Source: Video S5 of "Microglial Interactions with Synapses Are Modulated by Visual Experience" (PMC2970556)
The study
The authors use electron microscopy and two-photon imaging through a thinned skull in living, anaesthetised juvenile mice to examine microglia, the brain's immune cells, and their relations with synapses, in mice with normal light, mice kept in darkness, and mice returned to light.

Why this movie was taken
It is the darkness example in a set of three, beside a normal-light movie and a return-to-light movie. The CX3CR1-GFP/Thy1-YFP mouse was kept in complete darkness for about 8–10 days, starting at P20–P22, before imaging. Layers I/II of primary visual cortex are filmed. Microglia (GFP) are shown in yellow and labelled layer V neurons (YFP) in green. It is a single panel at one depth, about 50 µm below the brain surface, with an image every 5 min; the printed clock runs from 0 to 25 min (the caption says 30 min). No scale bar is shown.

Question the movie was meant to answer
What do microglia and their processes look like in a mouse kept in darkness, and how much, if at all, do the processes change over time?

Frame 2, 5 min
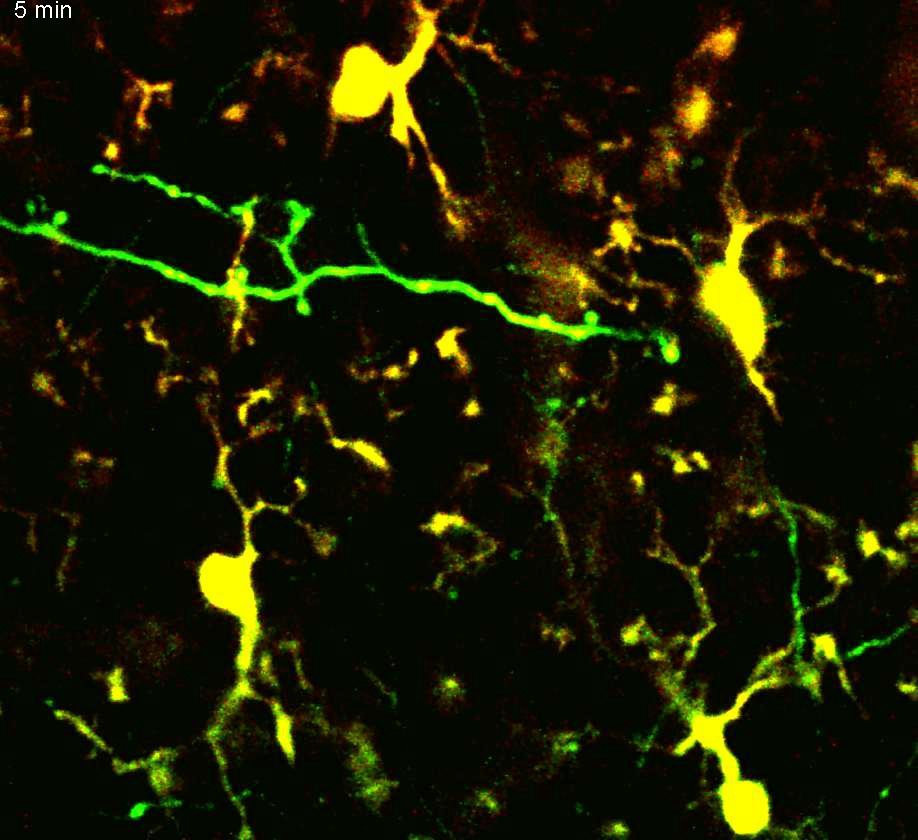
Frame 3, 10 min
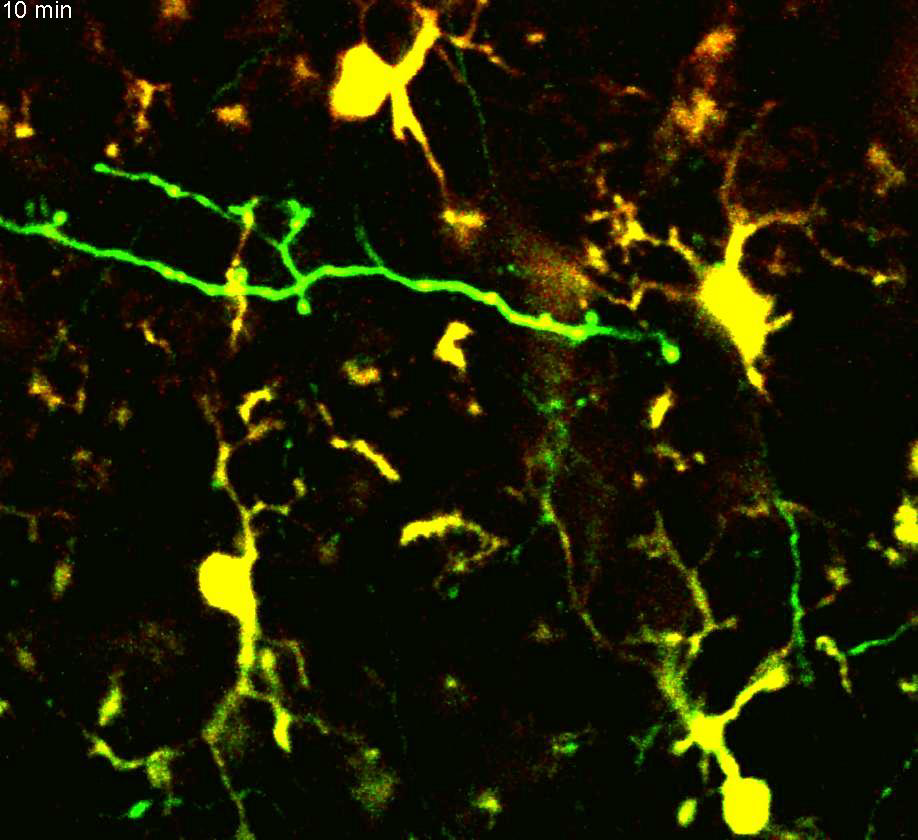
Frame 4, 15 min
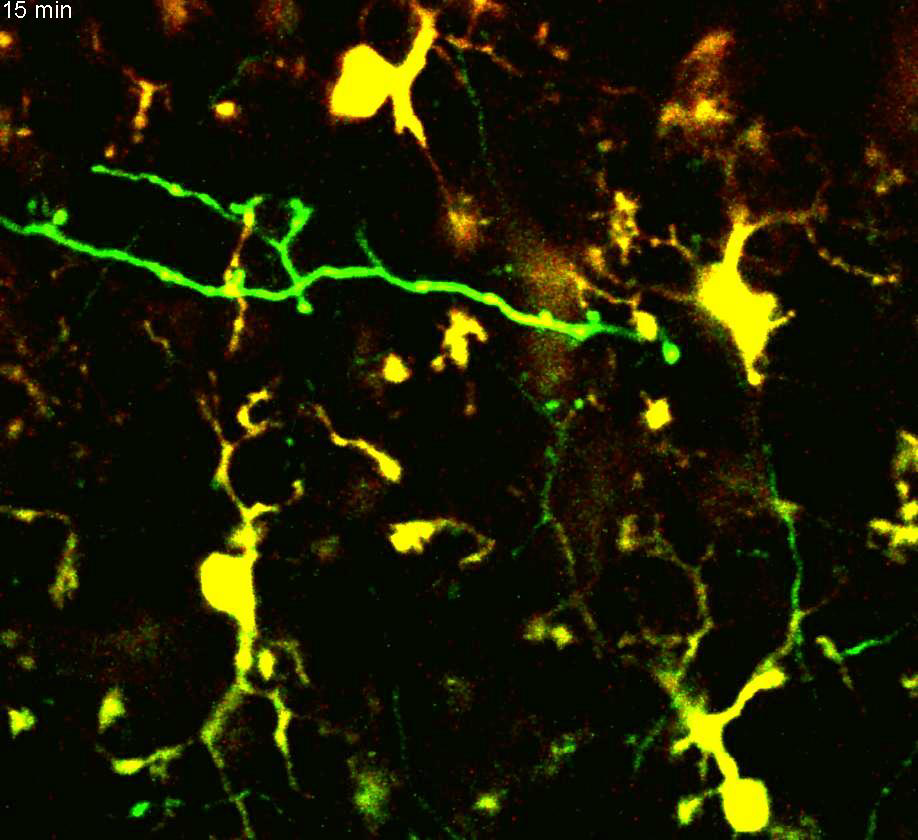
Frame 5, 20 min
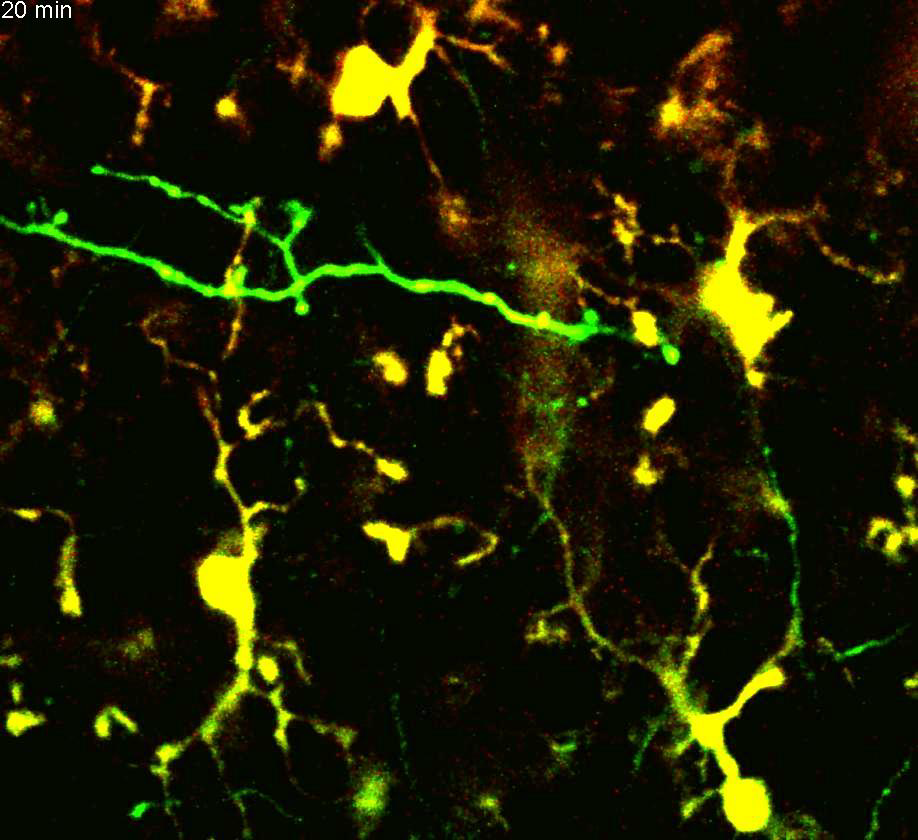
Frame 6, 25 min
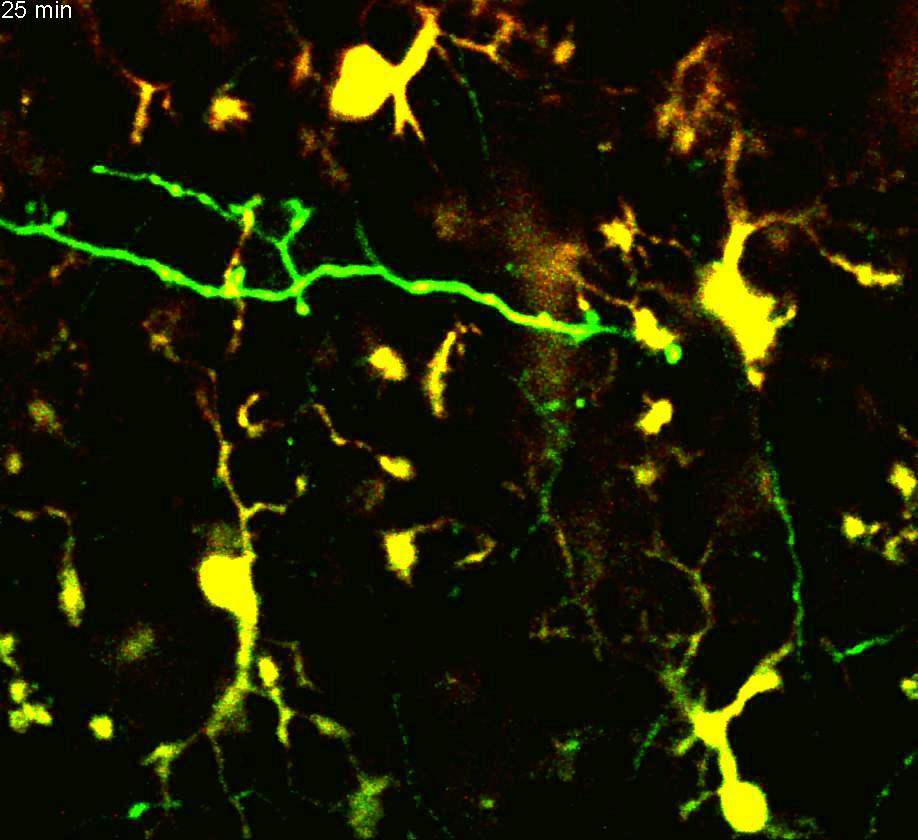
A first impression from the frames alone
A bulbous microglial ending forms and spreads along a dendrite tip while a sister twig enlarges to meet the last spine. Seen: the thin shaft carries almost no GFP at 10 min. A bright bulb covers it at 15 min, enlarges at 20 and 25 min, and lengthens until it abuts the terminal swelling. At 25 min a twig of the same branch enlarges and meets the last spine head. The dendrite does not visibly change. Inference: one branch may invest several neighbouring targets by swelling and spreading in place, rather than making a brief tip touch. Known: microglial contacts with synapses are usually described as lasting minutes. Entry from an adjacent plane and chance overlap in a crowded field remain possible.

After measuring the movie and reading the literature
Microglial bulb swells over a dendrite tip
In one dark-housed mouse, the end of one immune-cell branch swells into a bulb beside or over the thin end of a nerve-cell dendrite for at least 10 minutes, but most such bulbs in the field grow away from any labelled neuron, and the paper already prints a bigger, longer case from a normally lit mouse.

Microglia constantly extend and retract processes, many ending in bulbs. The first reader picked one bulb in a dark-housed mouse that appeared over the thin end of a labelled dendrite, and asked whether one branch invests several targets.

First, the limits. This is one event in one optical plane. Axial resolution is 1.3 µm and the authors say touching cannot be resolved. The raw stacks that could settle depth are not available here.

The bulb is real. Frames are registered and none repeats. Its final footprint is nearly empty until 10 min, then holds 432, 630 and 916 pixels at 15, 20 and 25 min. It hangs from a thin branch, with a small speck at the site at 10 min. The share of shaft under bright GFP goes from 0 to 0.47.

Other details are weaker. The sister twig was already there, its signal rises and falls, and its meeting with the spine is one frame. The swelling already overlapped GFP at 0 min and cleared. Part of the thin shaft dims at 20 min, so a small focus change is possible, and the spine is too near saturation to judge.

Is growth aimed at the dendrite? Shifted masks rarely match the rise (0.14%), but the site was picked afterwards and a looser mask gave P 0.03-0.07. A count speaks against it: 5 of 13 bulbs in this movie grew steadily and at least twofold, and only this one of the 5 lay on labelled neuron. Over three movies 3 of 25 growing bulbs and 5 of 55 others lay on YFP. Growing in place is common and showed no preference for labelled neurons; unlabelled ones cannot be seen.

Nor is it peculiar to darkness. In Video S1, from normal light, a bulb grows from 84 to 1291 pixels in 35 min, stretches along a dendrite past several spines, then breaks up. The authors print this as Figure 3A, show another bulb on an axon terminal in Figure S7A and report putative contacts of 5 to 50 min. Contact time was unchanged by darkness. Their electron microscopy already shows single processes touching several synaptic elements. Later work gives baseline contacts of 1.5 to over 20 min.

This exact event is on the page, in Figure S12B, undescribed. I judge it a true but ordinary case: a bulbous ending swelling beside or over a dendrite. Contact, cause and deliberate investment remain untested.

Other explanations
1) Bulb moved in from a neighbouring plane, sole cause: about 12%. For: single plane, abrupt step, shaft dimming at 20 min. Against: main dendrite stays in view, somata change little (the top soma does fall from 3253 to 2575 px), growth continues two more frames. 2) Chance overlap in depth without touching, compatible with the leading account: about 45%. For: 4 of 5 growers off YFP, no enrichment. Against: shifted masks rarely give such a rise, post hoc. 3) One branch deliberately investing several neighbouring sites: about 7%. For: extension runs along the shaft to the swelling; twig abuts the spine head. Against: n = 1, twig old and non-monotonic, one frame; swelling already overlapped at 0 min; no enrichment. 4) Darkness-specific or phagocytic act: <5%; no cup seen, larger repeat in normal light, contact duration unchanged by darkness. EM does show larger processes and more inclusions in darkness, which does not bear on this bulb. 5) Bleedthrough or saturation: <3%; red near zero on this shaft beforehand.

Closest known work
Nearest, opened: PMC2970556 (source). Same: bulbous ending spreading along a dendrite past several spines, tens of minutes. Left as new: only one more instance, in darkness, with a doubtful sister twig. Others opened: PMC7470825, contacts about 24/21 min at baseline, about 50-70 min after photodamage; no bulb analysis in passages read. PMC5015055, slices, contacts about 1.5 min, longer after LTP. PMC9586953, in vivo contacts about 4.4 min, longer at active spines. PMC4916329, repeated wrapping of swollen axons but not dendrites after strong stimulation. PMC9946443, putative shaft contacts and spine outgrowth. Abstract only: PMC5237828 (process convergence on axons and dendrites after seizures), PMC6220592, PMC5007295.

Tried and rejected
Drift, repeated frames, brightness change: not the cause. Shifted masks: suggestive with shaft mask, weak with looser mask; rejected as proof because post hoc. Growers on versus off YFP: 3 of 25 against 5 of 55, no enrichment. Spine change: near saturation, not measurable. Steady twig growth: rejected. Dark-specific behaviour: not supported; larger in normal light.

